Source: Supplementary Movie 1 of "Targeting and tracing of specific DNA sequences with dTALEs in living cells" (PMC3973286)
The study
The authors build a designer TALE protein (a programmable DNA-binding protein) against a 19-bp sequence in mouse major satellite DNA, fuse it to GFP (GFP-msTALE), express it stably in mouse J1 embryonic stem cells, and test whether it can be used to follow that DNA in living cells.

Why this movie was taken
It is the long-term live imaging of the GFP-msTALE line also carrying RFP-PCNA, a marker of the replication machinery used to tell the phases of DNA replication apart. Three panels: left, merge (GFP-msTALE green, RFP-PCNA magenta); middle, GFP-msTALE alone in grey; right, RFP-PCNA alone in grey. Spinning disc microscope, low laser power; z-stacks with 1.2 µm steps every 15 min. Whether single sections or projections are shown is not stated. 84 frames; the printed clock runs from 00:00 to 20:45 (h:min). Scale bar 5 µm.

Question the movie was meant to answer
How are the GFP-msTALE and RFP-PCNA signals distributed in the cell over time, and how do they relate to each other through the cell cycle?

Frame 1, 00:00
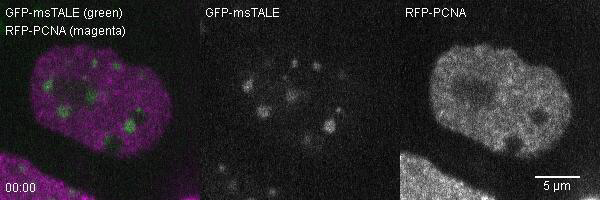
This mouse embryonic stem cell carries its major satellite repeats in the pericentromeric DNA of its chromosomes, and in interphase several pericentromeres cluster into compact heterochromatic chromocenters. GFP-msTALE binds a 19-bp sequence within that repeat, so thousands of neighbouring sites gather enough protein to stand out: here it marks roughly eight to ten spots of unequal size, probably because they hold different numbers of pericentromeres. Several spots lie against the nucleoli, the dark areas that exclude RFP-PCNA, as is usual for mouse chromocenters.

PCNA is the sliding clamp that holds polymerases on DNA. In other mouse cells it is diffuse in G1 and G2, forms many fine foci in early S, gathers at chromocenters in mid to late S, and disperses in mitosis. The movie can therefore test whether the TALE stays on its satellite DNA while that DNA is copied, condensed and segregated.

At present the cell is in interphase, with PCNA filling the nucleoplasm in a faintly mottled pattern and no bright accumulation on the TALE-marked spots. Its chromocenters are thus not visibly replicating. The mottling could be early-S foci or just noise over a diffuse pool, so G1, early S and G2 all remain possible until later frames order them.

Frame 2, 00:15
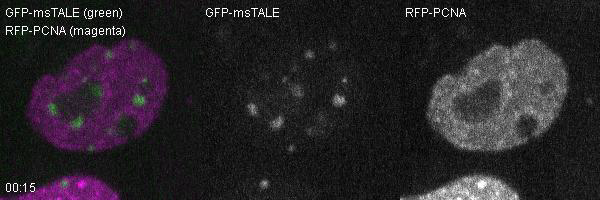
The nucleus has turned within the cell by roughly a quarter to a third of a right angle, carrying its chromatin with it as one body. The TALE-marked chromocenters keep nearly the same spacing, three of them still border the large nucleolus, and the smaller nucleoli have turned with them. Chromocenters therefore seem to hold their relative places over 15 minutes, so this is whole-nucleus movement rather than satellite DNA migrating through the nucleoplasm. Cytoskeletal forces or movement of the whole cell in its colony could drive it. A small spot near the nuclear edge is newly visible, probably because tilt brought it into view.

PCNA remains spread through the nucleoplasm without gathering at the chromocenters, so the cell's phase is still unresolved. The neighbouring nucleus shows a bright PCNA focus beside, not on, a TALE spot. It may be replicating other DNA there, but one focus in a partly visible nucleus cannot settle its phase.

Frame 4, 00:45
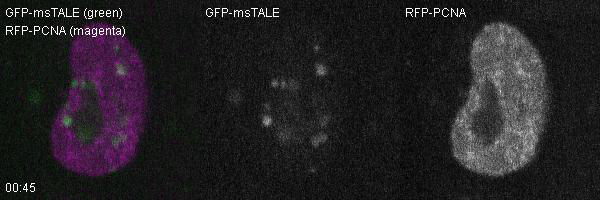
The nucleus keeps turning in the same direction and also changes shape, becoming longer and bean-shaped, with its concave side next to the large nucleolus, which narrows to a teardrop. Embryonic stem cell nuclei are generally soft, so cytoskeletal force or neighbouring cells could be bending this one, though tilt would also alter its outline. Halfway through, the chromocenters still keep their recognizable arrangement; by 00:45 several spots at the nucleolus have dimmed and others look newly resolved. Because the nucleus is tilting through the optical section, this need not mean the TALE has left its DNA or that chromocenters have split.

PCNA remains mostly dispersed, but one chromocenter away from the nucleolus now carries about 1.5 times the PCNA of the nucleoplasm, while the other TALE spots stay at or below background. That could be replication starting there, but the mottling reaches nearly the same height elsewhere, so the gain needs to persist. Before leaving view, the neighbouring nucleus showed several bright PCNA foci, which makes S phase likely there, with its visible TALE spot not clearly coinciding with them.

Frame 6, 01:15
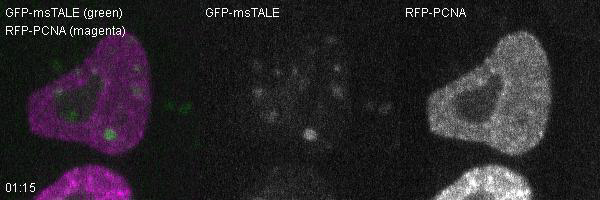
The nucleus is being reshaped. Over half an hour it goes from a bean to a rough triangle, with one lobe drawn out around the large nucleolus, whose teardrop shape widens while keeping a narrow tip. Pulling by the cytoskeleton or crowding by neighbours could do this. Chromocenters still ring the nucleolus and the brightest one stays compact, so satellite DNA remains clustered and TALE-bound as the nucleus deforms; other spots fade or reappear, probably with tilt.

PCNA gathers on no prominent chromocenter by 01:15. The single enriched spot of 00:45 has not persisted: the spot now in its place has about 1.2 times nucleoplasmic PCNA at 01:00 and none extra at 01:15, which weakens the idea that replication was starting there. A tiny PCNA point at the nucleolar border recurs in all three time points, without an obvious TALE spot; it might be one replication site, but is too little to assign S phase.

A nucleus now entering view has coarse, bright PCNA patches, suggesting S phase. Its TALE signal is too faint to show whether chromocenters are replicating.

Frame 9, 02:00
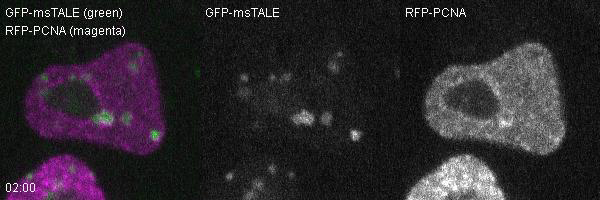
Replication may be starting at a few chromocenters of the central nucleus. Until 01:30 PCNA stays dispersed; at 01:45 small accumulations appear, one overlapping a faint TALE spot at the nucleolus and one touching the brightest chromocenter. By 02:00 the clearest PCNA focus covers part of a large TALE-marked cluster at the nucleolar edge, while a chromocenter beside it has no matching focus. Clamps loading onto satellite DNA in some clusters first would explain this, and TALE signal remains where PCNA gathers. However, few foci are involved and they cannot be matched from frame to frame, so S phase is likelier than before but unproven.

The cluster's sudden appearance, with other spots shifting, probably reflects nuclear turning or a change of optical section, not assembly of new heterochromatin. The large nucleolus loses its drawn-out tip, perhaps as strain relaxes.

The PCNA-bright neighbour now shows TALE spots that mostly do not match its PCNA patches, so it is probably replicating DNA outside chromocenters.

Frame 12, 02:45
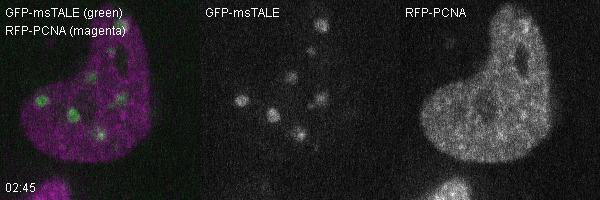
The central nucleus is now more likely in S phase, with some chromocenters replicating before others. PCNA stays on the large TALE-marked cluster at the nucleolar edge from 02:00 to 02:30, with smaller foci nearby; this persistence is what the brief overlap at 00:45 lacked. By 02:45 PCNA is granular across the nucleus and about 1.5 to 1.7 times the nucleoplasm on two of the four brightest TALE spots, while the other two show no gain. Clamps probably load at different times on different satellite clusters, and the TALE remains detectable where they gather, so replication does not visibly strip it off.

The nucleus bends and draws out one lobe, probably under outside force. Between 02:30 and 02:45 the large nucleolus almost vanishes, a small one appears, and other chromocenters replace the familiar set. The neighbouring nucleus shrinks to a cap at the same moment, suggesting a different optical level, so the replicating cluster cannot be identified at 02:45 and part of the new granularity may reflect that level.

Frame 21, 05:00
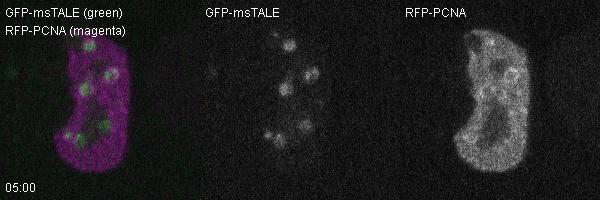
The central nucleus is now in S phase and copying satellite DNA in several chromocenters at once. From 03:30 to 04:30 PCNA repeatedly gathers on the large TALE-marked cluster at the nucleolar edge and on a neighbouring chromocenter, more strongly than the earlier mottling; at 04:00 five of the six brightest TALE spots carry about 1.3 to 1.75 times the PCNA of the nucleoplasm. In J1 stem cells chromocenters replicate second, after euchromatin and before the nuclear border (PMC7736824), so this is probably the passage from early to mid S. Around the nucleolar cluster at 04:30, and another chromocenter at 05:00, PCNA forms a patchy rim, as described around replicating chromocenters in mouse stem and somatic cells (PMC12134209). The overlap weakens from 04:45 to 05:00, when chromocenters by the large nucleolus show no clear PCNA gain; they may be out of step, or the turning nucleus may present others. TALE signal persists where PCNA gathers, so replication does not visibly clear it.

The large nucleolus returned at 03:00 with a probable match to the earlier cluster, so its loss at 02:45 was a change of level. The nucleus narrows into a bent rod by 05:00, through deformation, turning or both.

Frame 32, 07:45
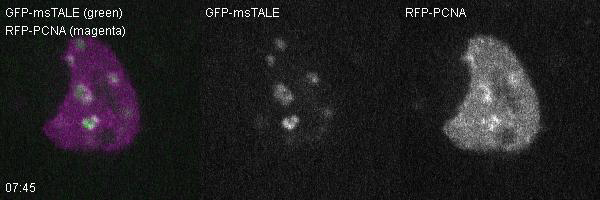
The cell is now fully in the chromocenter-replicating part of S phase, which in J1 stem cells is mid S (PMC7736824). From 05:30 PCNA gathers at chromocenters bordering the large nucleolus, and by 06:00 to 06:15 nearly every prominent TALE spot carries bright PCNA, mostly 1.3 to 2 times the nucleoplasm, while the nucleoplasm between them looks smoother. Clamps are probably concentrating on satellite DNA as early-replicating euchromatin winds down. Replication of the clusters overlaps widely, although starts may be staggered.

PCNA often forms paired grains or covers only part of a TALE spot, consistent with replication working through each domain piece by piece. The TALE stays visible throughout, so any displacement at forks must be local or brief. PCNA enrichment looks weaker at 07:15 but is clear again on two large clusters at 07:45, so the stage has not ended. A faint TALE haze in the large nucleolus probably reflects protein not bound to satellite DNA.

The nucleus broadens from a bent rod and becomes roughly triangular; the large nucleolus's disappearance at 07:45 probably reflects another level or turning.

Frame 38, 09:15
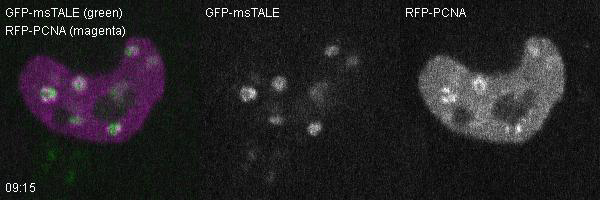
The cell is still replicating its satellite DNA, and the work is now clearest at the surface of each chromocenter. PCNA forms a patchy ring around a large chromocenter at 08:00, then partial or full rings around others from 08:45 to 09:15, with TALE-marked satellite DNA filling the core. This strengthens the surface-replication reading of the earlier rims. In other mouse cells, heterochromatin is thought to be copied at the domain edge and then move back inward, but the movie cannot show that movement. Each cluster keeps its compact TALE signal, so copying does not disperse it.

Not all clusters match: the diffuse TALE spot by the large nucleolus carries little PCNA at 09:15, so it may be finished, waiting or out of focus.

The large nucleolus returns at 08:30, supporting a change of level or turning at 07:45. The nucleus then bends into a crescent; a chromocenter drawn out along the nucleolus at 08:45 appears as two spots at 09:00, through stretching or tilt. A neighbour shows faint TALE spots without visible PCNA, perhaps because it lacks RFP-PCNA.

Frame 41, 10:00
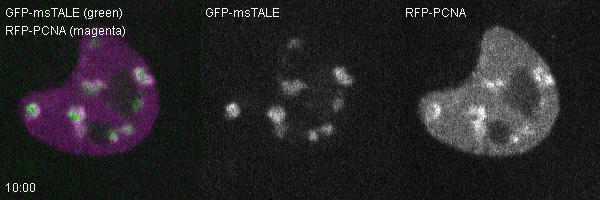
The cell is still replicating its satellite DNA, about four and a half hours after PCNA began gathering widely on chromocenters, and the stage shows no sign of ending. At 10:00 PCNA forms a crescent on one side of the chromocenter in the narrow lobe and a hook around another, while TALE signal fills their centers. Replication is thus probably uneven around each domain, although a tilted ring could also look like a crescent. Below the hook, PCNA is strong along a tail where TALE is weaker; this might be satellite DNA loosened for copying, or a second cluster partly out of focus.

The chromocenter on the far side of the large nucleolus carries TALE but little PCNA, so the clusters are still not in step. The weaker rings at 09:30 and 09:45 were temporary, probably because the nucleus was turning: it opens from a crescent into a broad two-lobed shape, and different chromocenters come into view.

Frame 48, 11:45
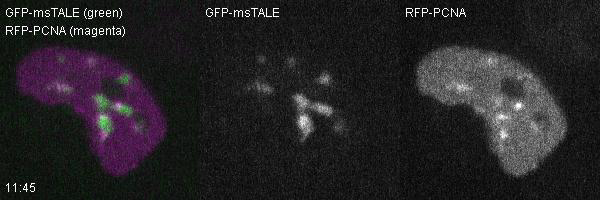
The cell may be starting to finish copying its satellite DNA. PCNA stays strong on several chromocenters until 11:15, but by 11:45 it has shrunk to a few compact points. The chromocenter across the small nucleolus loses its bright PCNA between 11:15 and 11:45, from about twice the nucleoplasm to none extra, while keeping weaker TALE signal. The largest one has PCNA only at its two ends, with TALE filling the core. Clamps are probably unloading as forks finish, leaving the last stretches at the edges, though tilt could hide other sites and PCNA still marks a faint cluster in the opposite lobe.

The nucleus narrows into a bent bean, and the large nucleolus is out of view by 11:00. At 11:15 and 11:30 a thin TALE strand links a chromocenter in one lobe to the pair at the small nucleolus, and at 11:30 about half of it carries PCNA at some 1.6 times the nucleoplasm. The strand is thus satellite chromatin with replication machinery on it. It may be stretched by bending or loosened while it is copied, or it may be a contact between clusters; by 11:45 they lie closer together.

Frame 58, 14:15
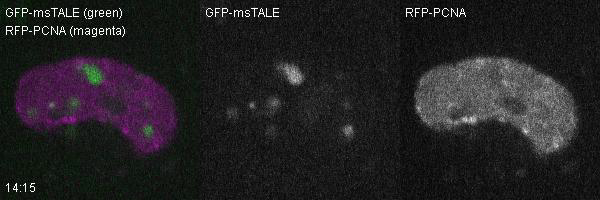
The cell has probably finished copying most of its visible satellite DNA and moved on to late-replicating chromatin at the nuclear edge. PCNA still coats parts of the paired cluster by the nucleolus at 12:15, and one part plus a small spot at the edge at 12:30; from 12:45 the large TALE-marked chromocenters carry none extra. Their TALE signal stays strong, its excess over the nucleoplasm nearly twice that at 00:00, so loss of PCNA is not simply loss of focus. Copied satellite DNA may bind more TALE, though clustering could also brighten it. Meanwhile PCNA foci recur along the nuclear border, ending at 14:15 as a short row on the concave side beside a nucleolus, with others toward the far lobe. In J1 stem cells chromatin at the nuclear and nucleolar borders replicates after chromocenters (PMC7736824), so this is late S.

Chromocenters by the small nucleolus draw together into one compact mass by 12:45. A thin TALE strand joins one of them to a chromocenter moving away at 12:15 and is gone by 12:30, as if stretched satellite chromatin parted or recoiled, or tilted out of view. The clusters lie as parallel bars at 13:30, probably as the nucleus bends and turns.

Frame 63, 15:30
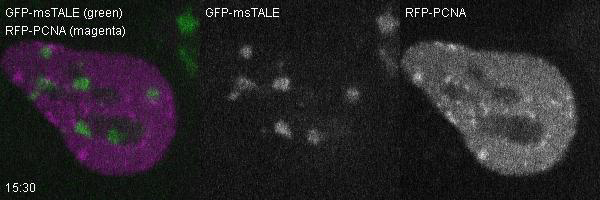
The cell remains in late S phase and is copying chromatin at two borders, the nuclear edge and the rim of the large nucleolus. PCNA foci recur along the envelope throughout, and by 15:15 a short row of grains lines the nucleolar margin, with weaker grains there at 15:30. J1 stem cells copy chromatin at both borders straight after their chromocenters (PMC7736824), so this supports the late-S reading. Most compact chromocenters, including two beside the large nucleolus, keep strong TALE signal without matching PCNA; their satellite DNA is probably copied, with the TALE still bound.

One cluster in the narrow lobe is less clear: its TALE signal becomes irregular and fainter by 15:15, and at 15:30 PCNA grains lie around it. It may be finishing late, or neighbouring DNA may be replicating.

The large nucleolus returns at 15:00, and the nucleus opens from a bent bean into a broad teardrop, through relaxation, turning or both. An arriving neighbour shows TALE spots but almost no PCNA, so its phase cannot be read.

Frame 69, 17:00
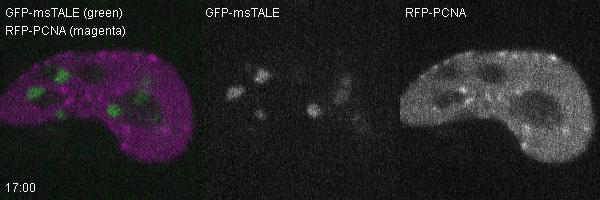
The cell is still in late S phase, about four hours after PCNA left most chromocenters. Its clamps keep working at the nuclear edge, around the nucleoli and in the chromatin between them: grains are clearest near the small nucleolus of the narrow lobe from 16:15 to 16:45, and small points still dot the convex border at 17:00. Individual foci come and go, through firing and finishing of replication sites or through tilt, so this stage is not visibly ending.

Chromocenters stay compact and TALE-bound, mostly without matching PCNA. Those away from the nucleoli now hold about a fifth less PCNA than the chromatin around them, and the large one near the far edge at 16:00 about a quarter less, as if dense satellite chromatin, once its clamps have unloaded, holds little free PCNA. The irregular narrow-lobe cluster of 15:30 is probably one of the compact spots seen there from 15:45, making unfinished copying less likely.

The nucleus bends from a teardrop into a kidney shape, and TALE spots by the large nucleolus become faint and drawn out, probably with tilt.

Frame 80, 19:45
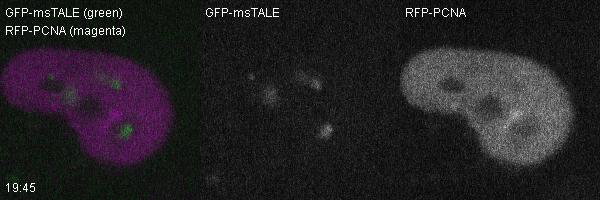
The cell is probably finishing DNA replication and approaching G2. PCNA still dots the nuclear edge at 17:30, then sits in fewer, sometimes brighter places: a patch at the convex edge at 18:00, and a bar about 2 µm long with a separate grain along the large nucleolus at 18:45, both about 2.4 times as bright as the nucleoplasm. These lie off the TALE spots, so they probably mark late-replicating DNA other than major satellite. In J1 cells, which are male, S phase ends with PCNA gathered in one region, identified as the Y chromosome copying all at once (PMC7736824). The bar is a good candidate, but nothing here labels the Y.

Foci also looked sparse at 18:00 and then returned, so a single smooth frame proves little. From 19:15 to 19:45, however, the nucleoli and TALE spots keep a similar arrangement while most PCNA foci disappear, which favors real clamp unloading over a change of level. A faint patch between two nucleoli remains, so S phase may not be quite over.

Chromocenters stay TALE-bound; their dimming at 18:00 and again from 19:15 probably reflects optical level. The nucleus keeps bending, with no sign of mitosis.

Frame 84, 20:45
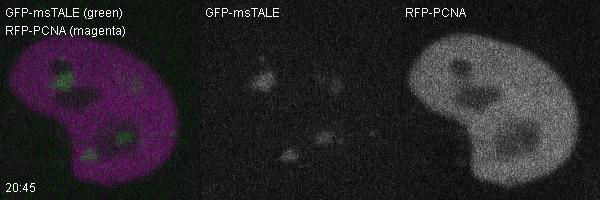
The cell has most likely finished S phase and entered G2. The last PCNA patch, between two nucleoli at 19:45, is gone by 20:00, and PCNA stays evenly spread through 20:45 except in the nucleoli. Because these nucleoli and several chromocenters stay recognizable over the hour, the clamps have probably unloaded from finished DNA rather than drifted out of view. This smooth nucleoplasm also helps place the start: from 00:15 to 02:00 PCNA was nearly twice as grainy, so with no mitosis before the chromocenter stage that cell was probably already in early S, although G1 at 00:00 is not excluded.

The TALE remains on compact chromocenters after their copying, one beside the small nucleolus and another overlapping the widening nucleolus in the bent lobe; changes in their brightness probably reflect tilt. The nucleus remains deformable, opening into a broad kidney. S phase lasted at least about 18 hours, from the first chromocenter foci to the last patch, against almost 11 hours on average in J1 cells (PMC7736824), so imaging or the tagged proteins may have slowed it. The movie ends before mitosis, leaving TALE binding to condensed chromosomes untested here.

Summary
Thousands of satellite repeats per pericentromere give GFP-msTALE its binding sites, so it marks the chromocenters. RFP-PCNA, the replication clamp, gathers where DNA is being copied and is otherwise spread through the nucleoplasm. In the first two hours the central cell has finely mottled PCNA, nearly twice as grainy as the smooth signal at 20:45, so it is probably already in early S, although G1 at 00:00 remains possible. PCNA gathers on one nucleolar cluster at 02:00, on several chromocenters by 04:00 and on nearly all prominent ones by 06:00. From 08:00 to 10:00 it forms rings and crescents around TALE-filled cores. It shrinks to a few points at 11:45 and has left most visible chromocenters by 12:45. Clamps then work mainly at the nuclear edge and nucleolar rims until about 19:00. The last patch disappears by 20:00, and even PCNA through 20:45 indicates probable G2. This order, with chromocenters before the nuclear border and a last bright patch, matches J1 stem cells in other work (PMC7736824). The nucleus turns and bends throughout while its chromocenters stay TALE-bound. Spots that vanish or reappear mostly reflect turning or optical level.

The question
The movie answers this partly. It shows clearly that the TALE stays in foci while PCNA changes from finely dispersed (00:00), to on and around chromocenters (first at 02:00, widely from 06:00 to 11:15, clearest from 09:15 to 10:00), to the nuclear edge away from most TALE spots (14:15), to evenly dispersed (20:45). PCNA on TALE spots rises to about 1.5 times the nucleoplasm at 10:00 and falls below it from 12:45. The two signals therefore coincide mainly in one stage, mid S, and satellite replication does not visibly remove the TALE; brief loss at individual forks would be missed. The full cycle is not covered: no mitosis or definite G1 appears, G2 is inferred from the last hour, and only one cell is followed through.

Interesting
PCNA rings chromocenters while TALE fills their cores (08:00 to 10:00). Satellite DNA may be copied at the domain surface, and ring-shaped mid-S labelling around chromocenters is known in mouse cells (PMC12134209); I am fairly confident of the rims, but not of DNA moving there. Pulse-chase nucleotide labelling with super-resolution imaging could test this.

Replication is slow: PCNA marks chromocenters for about ten hours (02:00 to 12:15), and late foci last about six to seven more. Other J1 cells spend about 4.5 and 3 hours in these stages (PMC7736824). Light damage, TALE binding or PCNA overexpression might slow forks or delay origins; another programmable binder, dCas9, impedes forks on tandem repeats in yeast (PMC7826275). The duration is fairly certain for this cell, but the cause is unknown. Compare S-phase length with and without each protein and illumination, and measure fork speed on DNA fibres.

The nucleus bends strongly, and a TALE strand links chromocenters at 11:15 to 11:30 and another at 12:15; the 11:30 strand carries PCNA. Force on a soft nucleus might stretch satellite chromatin, perhaps loosened by copying. The bending is clear, but the stretching is a guess. Fast three-dimensional imaging with actomyosin inhibition or a severed cytoskeleton–nucleus linkage could test it.

